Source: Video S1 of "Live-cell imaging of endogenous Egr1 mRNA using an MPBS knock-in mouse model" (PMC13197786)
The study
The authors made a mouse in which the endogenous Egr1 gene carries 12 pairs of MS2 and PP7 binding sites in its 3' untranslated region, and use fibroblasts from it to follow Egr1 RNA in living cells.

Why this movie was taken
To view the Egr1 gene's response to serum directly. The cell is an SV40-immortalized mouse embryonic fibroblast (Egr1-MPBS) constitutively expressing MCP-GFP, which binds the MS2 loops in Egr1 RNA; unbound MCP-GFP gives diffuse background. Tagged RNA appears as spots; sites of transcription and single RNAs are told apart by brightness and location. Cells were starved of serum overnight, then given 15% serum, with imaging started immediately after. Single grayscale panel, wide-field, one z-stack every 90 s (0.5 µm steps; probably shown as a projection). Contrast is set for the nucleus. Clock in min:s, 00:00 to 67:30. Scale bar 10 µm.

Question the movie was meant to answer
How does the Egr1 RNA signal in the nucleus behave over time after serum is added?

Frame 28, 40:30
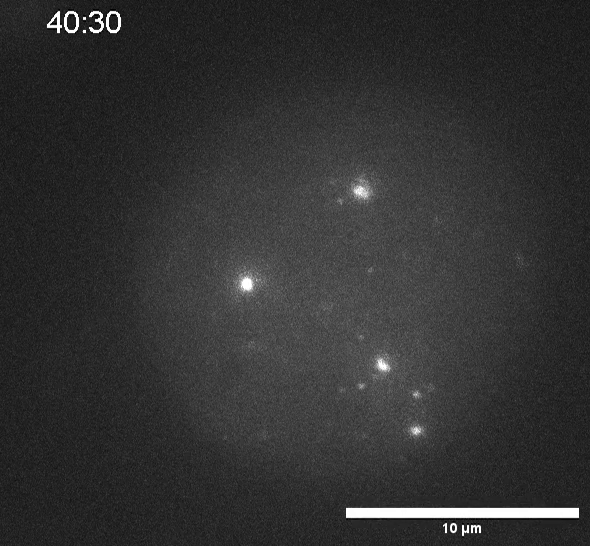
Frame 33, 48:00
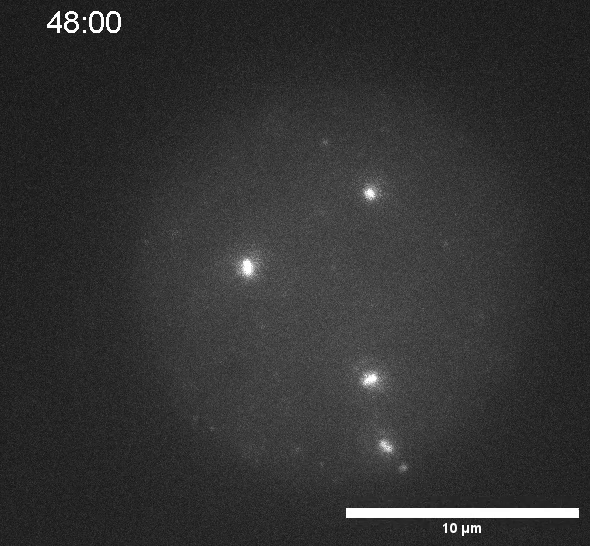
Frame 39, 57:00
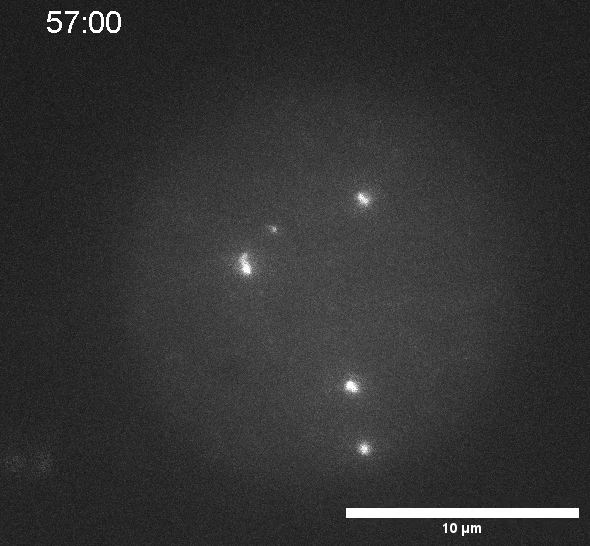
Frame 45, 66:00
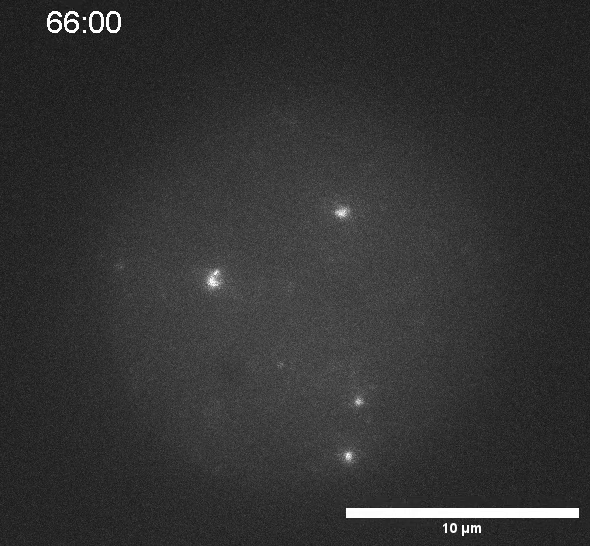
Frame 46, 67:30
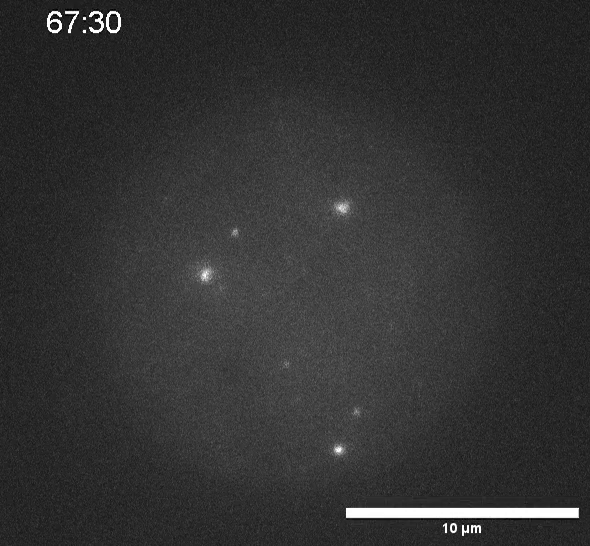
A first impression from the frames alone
The collapsing Egr1 copy shifts about 1 µm in the same few minutes in which it loses its RNA. Frames: from 58:30 to 63:00 the gap between the edge site and its neighbour shrinks from about 3.0 to 1.9 µm, while the neighbour's gap to the central site grows from about 6.9 to 8.3 µm (rough readings from the sheets). The far interior–central gap changes much less. The shift begins as the site becomes two-lobed at 61:30. By 63:00 only the lobe away from the nuclear interior survives, with specks on the interior side. Established knowledge: interphase loci usually wander by a few tenths of a micrometre over minutes. Inference: loss of one lobe (one sister falling silent, or an RNA cluster departing) moves the apparent centre, but half a lobe spacing seems too small for the whole shift. The rest may be chromatin relaxing or moving as transcription stops, or the remaining spot may be RNA that has left the gene.

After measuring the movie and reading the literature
One fading Egr1 site drifts one micrometre outward
In one fibroblast nucleus, one of four glowing Egr1 RNA spots moved about 1 µm relative to the others over 4.5 minutes around the time it lost its RNA, but a single two-dimensional event without a DNA label cannot show that the gene moved or that shutting down caused it.

What cannot be tested comes first: there is no DNA label, no z information and only one event in one of four sites of one nucleus. I can say whether the RNA spot moved, not whether the gene did or why.

The shift is real in projection. Between 58:30 and 63:00 the spot's gap to the edge site falls from 2.94 to 1.94 µm and its gap to the central site grows from 6.98 to 8.23 µm, while the edge-central gap barely changes (9.61 to 9.39 µm). In the frame of the other three sites it moves 1.20 µm. Two references independent of those sites agree: it moves about 0.9 µm away from a dark nuclear patch and 0.9 µm farther from the nuclear centre.

The first reader was right that losing one lobe is not enough: the lobes lie 0.37 µm apart, worth about 0.2 µm, and the surviving lobe itself travelled most of the way.

The link to shutdown is undecided and leans weak. A slow fall in brightness began before the shift, and the steep fall came after 61:30, when the spot had already moved 0.74 µm. Other sites made 0.8-0.9 µm excursions while brightening, and typical movement is the same in fading and other intervals (0.40 and 0.42 µm). Against my reading, the next two largest independent steps also fall in fading intervals. Leaving out the selected event, 2 of 8 fading episodes contain a step above 0.8 µm, versus 6 of 119 other windows, p = 0.08. In the one other movie opened, the only reliable gap changes by at most 0.49 µm per three frames, although it widened slowly by 1.5 µm while one site dimmed.

Tilt remains a rival. A rigid 3D arrangement with modest tilt fits the last seven frames as well as the worst control window. Arrangements learned from earlier frames mispredict this site by 0.5-1.2 µm, and the nuclear outline keeps its size and shape. I favour a real shift of the RNA spot within the nucleus, not proven. RNA that has left the gene is also possible, since most nuclear Egr1 mRNAs are stationary (Fig. 6I).

The paper plots this copy's intensity (TS4, Fig. 4D); I found nothing on its position in the text searched or in Figs 3-6 and S2. That an inactive locus is more mobile is already reported with a DNA label (PMC12393356) and for chromatin globally (PMC6504897). What is left is one large excursion of one Egr1 spot. A DNA label across many cells, aligned to shutdown, would decide it.

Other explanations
1. Locus movement linked to shutdown (release of chromatin constraint), about 20%. For: coincidence; three largest independent steps fall in fading intervals; published higher mobility outside bursts. Against: p = 0.08 without the selected event; 6 of 8 other fading episodes have no step above 0.8 µm; no fast step in Video S2.
2. Out-of-plane tilt or 3D deformation seen in projection, about 18%. For: no z data; with depth limited to ±3 µm one rigid 3D structure and tilts up to 20° fits frames 40-46 at 0.125 µm rms, equal to the worst control window (0.05-0.125). Against: structures fitted to frames 27-40 or 21-40 miss N by 0.5-1.2 µm at frames 42-46, versus about 0.05-0.35 µm on frames before the training range; outline area stays 197-202 µm². E is also missed by 0.25-0.6 µm there, so part of the misfit is general. Not excluded.
3. Remaining spot is RNA that left the gene, about 10%. For: no DNA mark; nearby specks; faint frame-46 spot; about 60% of nuclear Egr1 mRNAs are stationary (Fig. 6I), so a freed RNA need not diffuse far. Against: the moving lobe is bright and continuous through frames 40-43.
4. Loss of one lobe: real, about 0.2 of 1.2 µm; rejected as main cause.
5. Stage drift, tracking swap: excluded by relative distances and by eye. Clipping (14, 9, 2, 0 pixels at N in frames 40-43) biases early brightness down, not the displacement; the clip-tolerant flux gives the same timing.

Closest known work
Nearest: PMC12393356 (opened; preprint). Dual DNA/RNA imaging of NRIP1 in MCF7 cells: locus mobility is lower during bursts than between them, and flavopiridol raises it. Same: a signal-induced gene compared between active and inactive phases. Differs: DNA label and mobility statistics. Left as new: only one approx. 1 µm outward excursion of an Egr1 RNA spot in serum-stimulated fibroblasts.
PMC6504897 (opened): active RNAPII globally constrains chromatin; inhibitors release it. Differs: single nucleosomes over seconds, radius of constraint about 0.14 µm.
PMC9302598 (abstract only): transcription inhibitors that block transcription factors increase movement of CRISPR-labelled telomeric DNA.
PMC13039108 (abstract only): Klf4 locus motion with a DNA label in mouse pluripotent cells.

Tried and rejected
First tracking script printed nothing, replaced by a check. A correlation script stopped on a formatting error, rerun in a check. Free-depth 3D rigid fits gave depths above 50 µm, so depth was bounded; that left tilt possible, and the train/test fit weighed against it. My earlier statement that other fading sites did not move unusually far was wrong and is withdrawn: C 16-19 and T 38-41 did. My earlier statement that motion clearly led the loss of RNA is narrowed: it preceded the steep loss but followed a slow decline. E's apparent 0.86 µm shift at 40-43 arises largely because N is one of its anchors; other per-site values share this weakness. No DNA-label test was possible.

